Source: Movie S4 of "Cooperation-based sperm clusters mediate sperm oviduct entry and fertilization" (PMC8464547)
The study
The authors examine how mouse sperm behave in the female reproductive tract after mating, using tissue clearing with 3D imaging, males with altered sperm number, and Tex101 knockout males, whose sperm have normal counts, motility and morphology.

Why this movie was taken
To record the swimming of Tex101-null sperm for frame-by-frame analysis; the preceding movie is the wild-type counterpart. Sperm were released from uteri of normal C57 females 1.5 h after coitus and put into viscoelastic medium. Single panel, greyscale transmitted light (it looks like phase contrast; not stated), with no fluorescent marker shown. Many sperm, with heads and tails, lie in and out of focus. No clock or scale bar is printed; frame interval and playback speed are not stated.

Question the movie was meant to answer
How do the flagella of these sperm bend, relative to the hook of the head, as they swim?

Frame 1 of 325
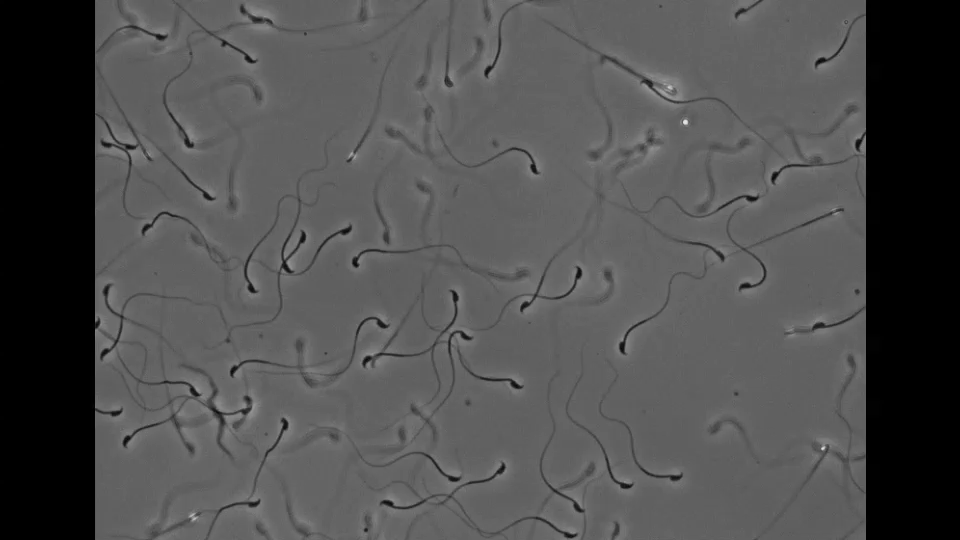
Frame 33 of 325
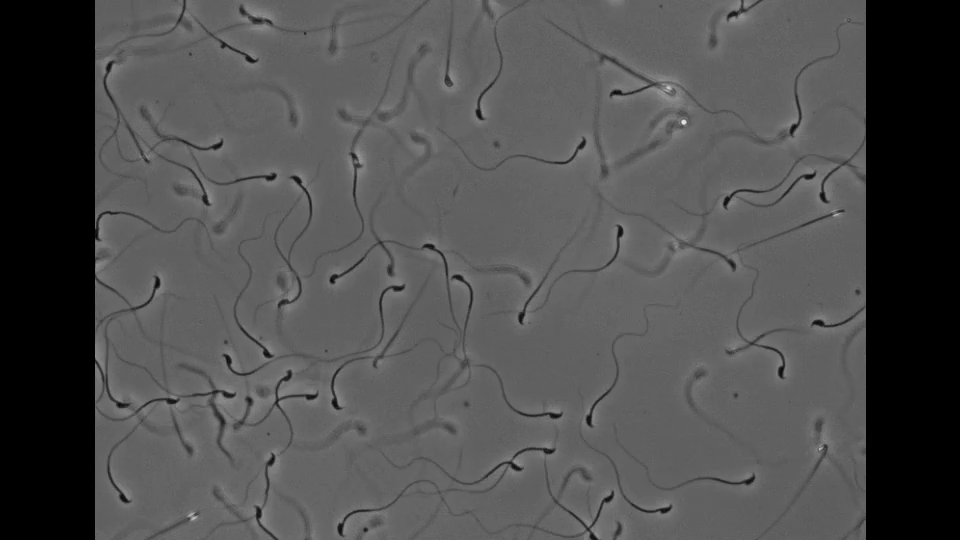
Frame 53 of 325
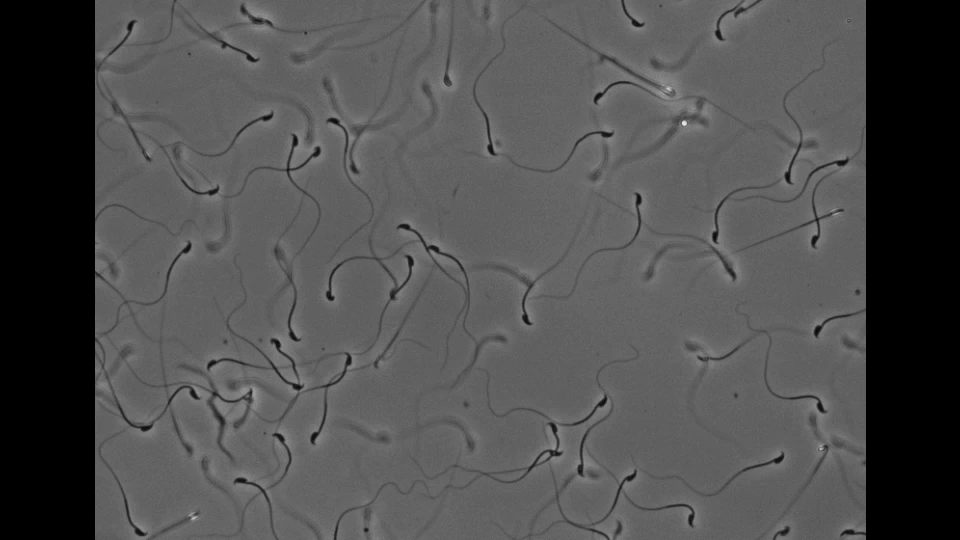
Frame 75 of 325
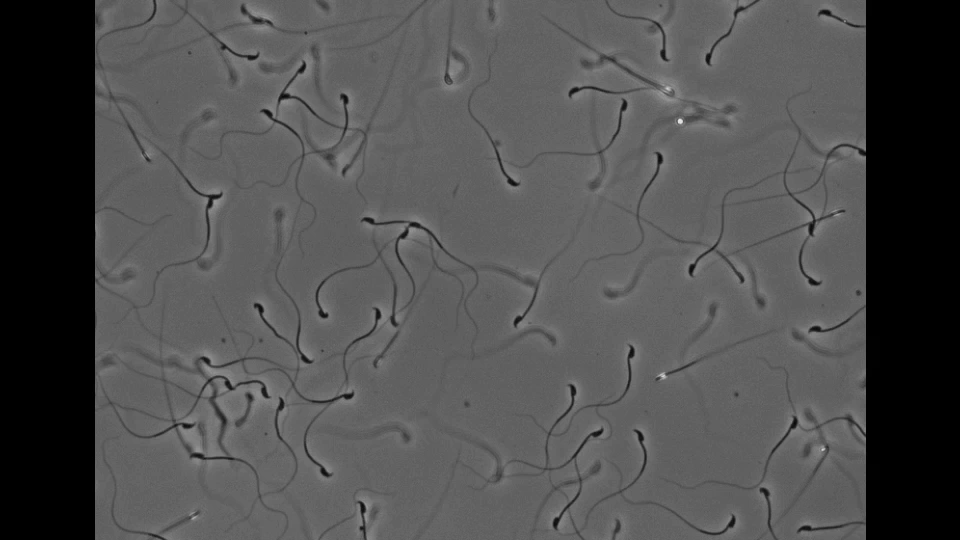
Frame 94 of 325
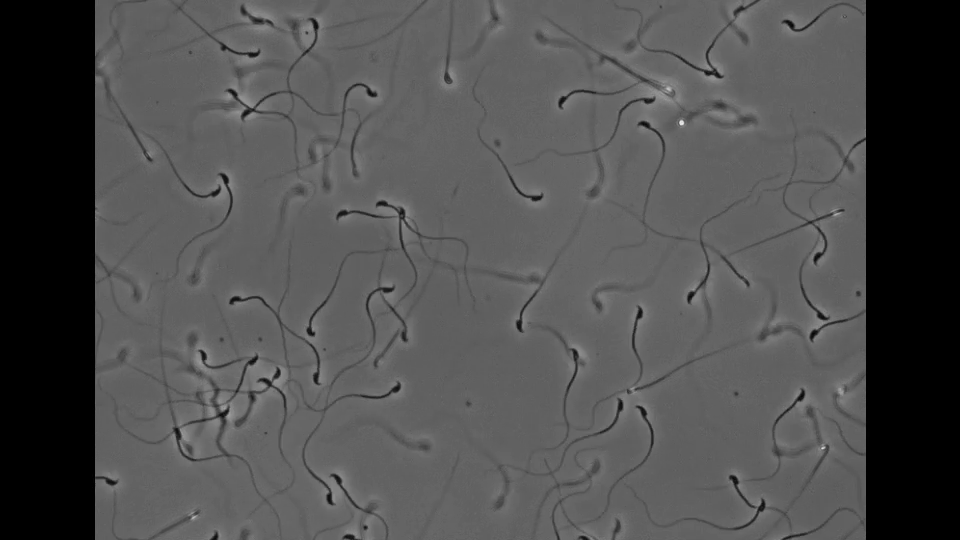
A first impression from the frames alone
Tex101-null sperm lean pro-hook, whereas wild-type sperm scored the same way lean anti-hook. Seen: the hook-scored counts in my summary give bends above 45 degrees near the head as 319 pro-hook to 188 anti-hook here, against 51 to 149 in the wild-type movie. The average lean is anti-hook in 16 of 81 cell stretches here and 22 of 30 there. Both directions still occur in most cells (69 of 81 stretches), so the balance changes and neither doublet set is lost. The background says count, motility and morphology are normal, so a directional bias could be a hidden motility defect. Established: pro-hook and anti-hook bends have been linked to different calcium signals in other work. Inference: losing TEX101, or its effect on ADAM3, may shift calcium handling or doublet dominance. Alternatives are movie-to-movie differences in time since recovery, capacitation state, density, surface contact or resting head angle.

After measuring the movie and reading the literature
Mutant sperm tails bend mostly toward the hook
In one movie of mouse sperm lacking TEX101, the tail bends on average toward the hooked side of the head in 73 of 82 tracks, against 12 of 23 in one movie of normal sperm; the source paper already reports this imbalance.

What could not be tested comes first. There is one usable movie per genotype, no male identity, and no immotile cell that gave a resting head angle. My measurements compare two preparations; they do not establish a genotype effect.

Mouse sperm have a hooked head, so each tail bend can be scored as toward the hook or away from it. The first reader said that Tex101-null sperm favour the hook side and wild-type sperm the other side. The first half holds in this movie; the second is weak.

I located heads with one template built from both movies, traced the tail and used cell tracks as the unit. Mean tail-only bend was pro-hook in 73 of 82 null tracks and 12 of 23 wild-type tracks, +10.9 against +0.05 degrees. Measured from the head axis, the leans are +41.8 and +18.6 degrees. Beat spread is equal, so the balance moves and not the amplitude. The difference keeps its sign under five trace filters, in both halves of the movie and at all neighbour distances. Hook side is consistent.

Several results narrow the claim. Wild type has 321 pro and 370 anti tail-only bends above 45 degrees, far from the reader's 51 to 149, and measured from the head axis it leans pro-hook (808 to 299). A loose filter makes wild type mildly anti-hook (17 of 25 tracks); a strict one makes it mildly pro-hook. Some of the lean sits at the neck, 30.2 against 23.8 degrees. Tracks are fragments, so cells may be counted twice. Run lengths favour prolonged pro-hook phases in nulls but pool runs and not cells.

The source paper already states the result: wild type 'almost symmetric', nulls with 'prolonged pro-hook bending and a brief anti-hook bending', with maximal angles from four males per genotype in Fig 2G-L. So the bias is reported, and the paper uses it to explain failed clustering. One measurement disagrees with the paper: it finds stronger maximal anti-hook bending in nulls, while my per-cell extremes are weaker there (-56 against -75 degrees). Selected brief events, or sharp bends that my tracing missed, could explain this.

The nearest independent paper opened is on Cris mutants, whose midpiece stays anti-hook, the opposite state; it cites calcium proposals for each direction. Calcium, ADAM3 and doublet dominance are untested here. Verdict: a real difference between two movies, already the authors' own finding; little is left as new.

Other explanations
1. Difference between preparations (male, capacitation, time since recovery): not excluded by my pixels; the authors' 4 males per genotype weigh against it. About 0.25.
2. Density or contact: the null movie is much more crowded. Against: within it, lean is 43.9, 42.1, 44.0, 41.1 deg from nearest neighbour <40 px to >110 px (frames). Not excluded: overall crowding or surface contact. About 0.07.
3. Resting head or neck angle alone: neck angle differs by 6.4 deg, which supports part; tail-only bend still differs by 10.9 deg. Resting angle not measured. About 0.05 as the whole cause.
4. Selective tracing: changes the means clearly (wild-type tail-only from +4.9 to -3.6) but not the sign of the difference. About 0.03.
5. Wrong hook calls: 99% and 97% of accepted heads share one handedness, and the 10 zooms agree. About 0.02.

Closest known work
PMC8464547 (opened; source): same contrast, direction and movies, with plotted angles. Left as new: only cell-level numbers for the two movies and the mismatch on anti-hook extremes.
PMC3854790 (opened, passages; Cris mutant): the nearest independent paper. Same kind of hook-referenced asymmetry in a knockout, but the midpiece stays anti-hook, the opposite direction. It cites a proposal that CatSper entry favours pro-hook and store release anti-hook.
PMC4354980 (opened for a word search only; no match for the hook terms): its abstract covers asymmetry and rolling in mouse sperm; no TEX101.
PMC12443989, PMC7401031 (not opened; abstracts): utero-tubal junction knockouts; the openings shown do not mention hook-side bending.

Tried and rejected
Local crowding (no trend with neighbour distance). Hook-side error. Trace-filter bias as the whole cause (it does change the size). Drift over the movie (halves agree). Duplicate frames (removed). Resting angle from immotile cells: failed, 0 tracks met the criterion. Files 2, 3, 6, 7 as replicates: unusable. Calcium mechanism: not testable here. Searches found no second report on TEX101 waveform.

